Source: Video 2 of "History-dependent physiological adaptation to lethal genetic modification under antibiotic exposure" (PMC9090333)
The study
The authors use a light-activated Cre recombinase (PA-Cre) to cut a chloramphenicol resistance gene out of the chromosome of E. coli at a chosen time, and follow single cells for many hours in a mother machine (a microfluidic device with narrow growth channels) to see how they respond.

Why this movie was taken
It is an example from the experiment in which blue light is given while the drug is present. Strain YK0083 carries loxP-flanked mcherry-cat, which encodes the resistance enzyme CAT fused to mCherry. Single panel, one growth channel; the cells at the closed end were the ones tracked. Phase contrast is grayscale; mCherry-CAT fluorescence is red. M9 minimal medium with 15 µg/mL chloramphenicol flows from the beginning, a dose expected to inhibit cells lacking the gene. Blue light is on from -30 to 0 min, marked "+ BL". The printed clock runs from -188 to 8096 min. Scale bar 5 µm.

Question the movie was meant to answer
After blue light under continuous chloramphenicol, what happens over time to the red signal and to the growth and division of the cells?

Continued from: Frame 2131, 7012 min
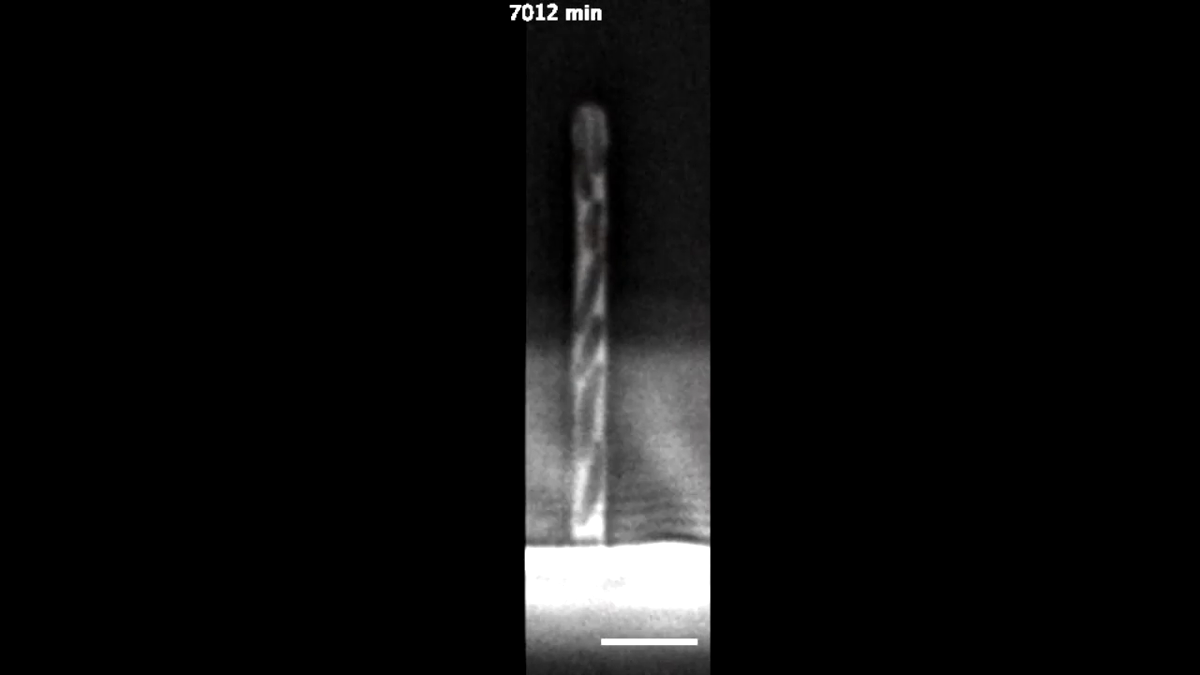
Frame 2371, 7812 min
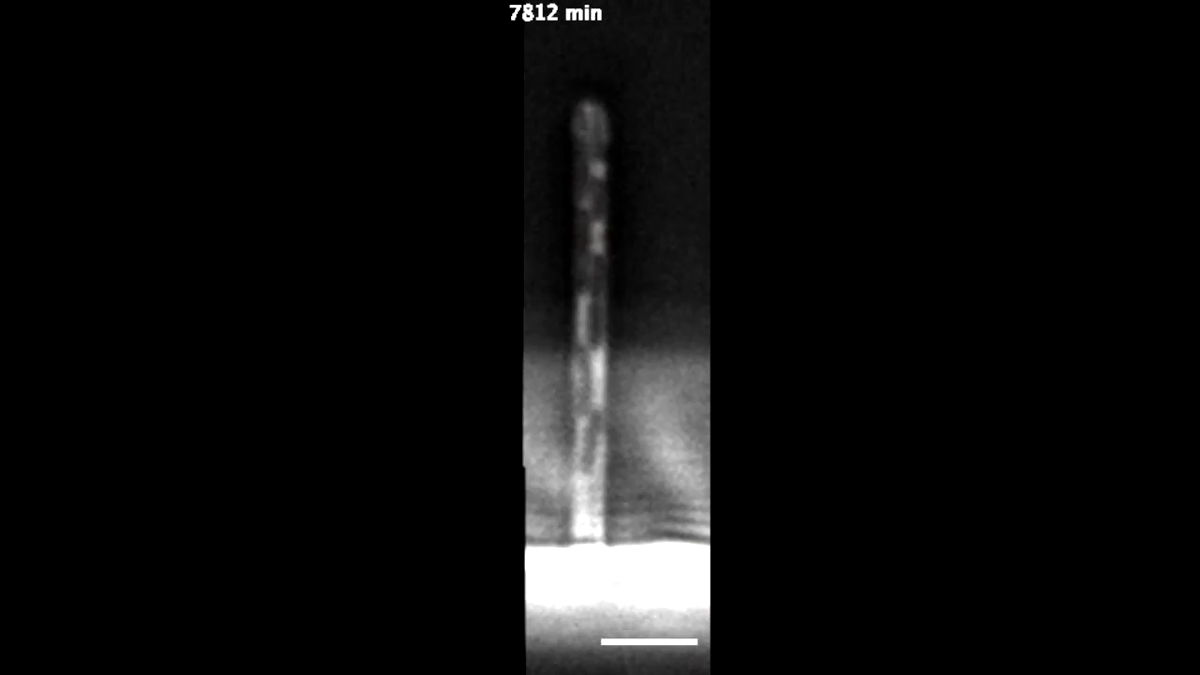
The lineage holds a dynamic steady state in chloramphenicol, with growth roughly matched by washout. The outermost cell is lost about eight times in 800 min, at roughly 7045, 7160, 7295, 7395, 7480, 7610, 7730 and 7790 min, and after each loss the column advances 2-4 µm, apart from some smaller steps. Added up, these advances correspond to the whole column doubling in about 9 hours, within the earlier range; straightening of tilted rods adds some uncertainty.

Septation keeps pace, because after more than one doubling the channel still holds staggered rods mostly 2-4 µm long rather than filaments.

The closed end, though still pale, is where part of this growth begins. The boundary at its outer edge moves from about 1 µm at 7230 min to 3 µm at 7460 min; at 7480 min a new boundary stands at about 1.4 µm, and this one moves out to nearly 4 µm by 7760 min, when another appears behind it. A cell there is therefore elongating and dividing about every 5 hours, perhaps helped by some sliding, and supplying daughters to the column. This rules out a ghost or an empty space.

mCherry-CAT shows no convincing return, so adaptation without visible enzyme still fits best, by a mechanism the images cannot identify.

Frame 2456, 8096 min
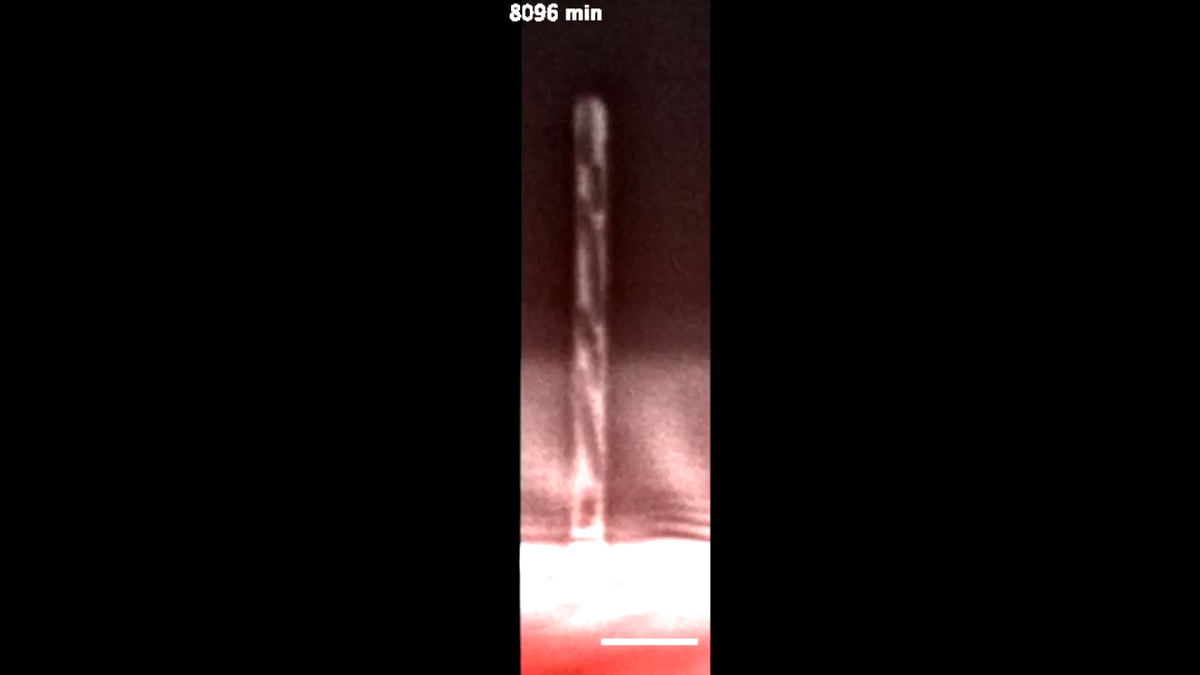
The lineage ends the movie still living in chloramphenicol, about 135 hours after blue light. One cell near the mouth now carries clear mCherry-CAT-channel signal, about two-fifths of the starting brightness, which none did at 7812 min. It is about 2.5 µm long at 7864 min, the labelled length is about 4 µm at 7912 min, and two labelled rods are present by 7928 min; both are gone by 7980 min. Growing that fast, in about an hour per doubling like the cells before the light, it probably still makes CAT. Its sudden appearance in the outermost position suggests that it arrived from the flow, although re-expression is not excluded. Its unlabelled neighbours do not share the signal, and it leaves no marked lineage. It also shows that the camera could still detect mCherry-CAT, which strengthens the no-signal evidence in the survivors.

At the closed end, a slender cell is sharply resolved from about 7845 min, and by 7980 min a tilted cell with a short rod beside it occupies the space, so this end is still inhabited. The retained cells remain dark, intact rods. A rod about 2 µm long near the mouth at 8096 min may be displaced or newly arrived. The final field-wide fluorescence includes empty regions, so it is not CAT returning.

Overall, cells slowed, filamented, then resumed division without sustained CAT signal, probably through physiological adaptation.

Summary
*E. coli* here starts out protected by CAT, which acetylates chloramphenicol before it can block ribosomes. Before blue light, mCherry-CAT-positive cells grow and fill the channel. Light (-30 to 0 min) should activate PA-Cre to excise the gene. The inherited protein is still plain at 96 min, falls to about an eighth by 280 min and reaches background by about 550 min, consistent with dilution through growth.

Growth fades gradually rather than stopping at once: doubling takes roughly 3 h around 400-560 min and 4-5 h around 650-850 min, and a division is visible at about 1010 min. Near-arrest follows, at about 1100-1410 and 1680-2160 min. Two survivors then elongate steadily. The closed-end cell becomes a roughly 14 µm filament by 3328 min, has a septum by 3445 min and separates unequally by 3628 min. The long daughter pales and disappears by about 3995 min, while the short one founds about seven short rods by 4512 min. Its descendants double in very roughly 6-12 hours, with growth balancing washout, and live cells remain at 8096 min. Translation has probably adjusted to the drug.

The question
The mCherry-CAT signal drops about eightfold within five hours of the light and is at background by about 550 min, with no convincing return in the lineage. Growth slows over the first 18 hours and nearly stops, elongation resumes between 2164 and 2780 min, division follows at 3445-3628 min, and slow proliferation continues to the end. The frames at -188, 1880, 3628 and 5696 min show this sequence; fluorescence at 8096 min also fills empty regions, so it is not CAT. In the authors' companion movie of YK0085, which did not restore growth under the same dose, the rods stay nearly unchanged from about 1200 to 4312 min, so the regrowth here is not what simple exposure to the drug gives.

The movie answers clearly for signal loss and eventual recovery in this lineage. It answers only partly for the slow phase, where sliding and focus obscure small growth, and for cause. Excision is not seen directly, and trace CAT cannot be excluded, particularly because in other work fluorescence per reporter protein falls under chloramphenicol [PMC13622061, a preprint]. One channel cannot show how common recovery is; the same group reports that a small fraction of gene-deleted cells continues to grow [PMC10262074].

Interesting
1. Elongation recovers well before division: filaments form, then progeny shorten to 2-4 µm. Division proteins may recover later than overall biosynthesis. I am confident of the order, not the cause. Imaging FtsZ, Min proteins and nucleoids would test whether septum assembly or chromosome segregation is limiting.

2. Sisters from the unequal division differ in fate: the long one disappears, the short one proliferates. Damage or missegregated DNA in the filament could explain this. The difference is clear, but death is only probable and this is one pair. A membrane-integrity dye and a DNA marker, followed across many pairs, would test it.

3. Recovered descendants hold a slow doubling time for more than two days, while a labelled cell that appears by the mouth at 7864 min seems to double in about an hour. The slow state could be physiological, such as altered ribosome composition, or a mutation. I favour physiology: the same group reports continued growth without other genetic changes [PMC10262074], and in their companion movie with tagged ribosomal proteins the RplS-to-RpsB signal ratio rises about fivefold during slow growth and returns to its starting range with recovery. Sequencing of this lineage, and drug withdrawal followed by re-exposure, could still separate them: a mutation should remain protective, whereas adaptation should fade.

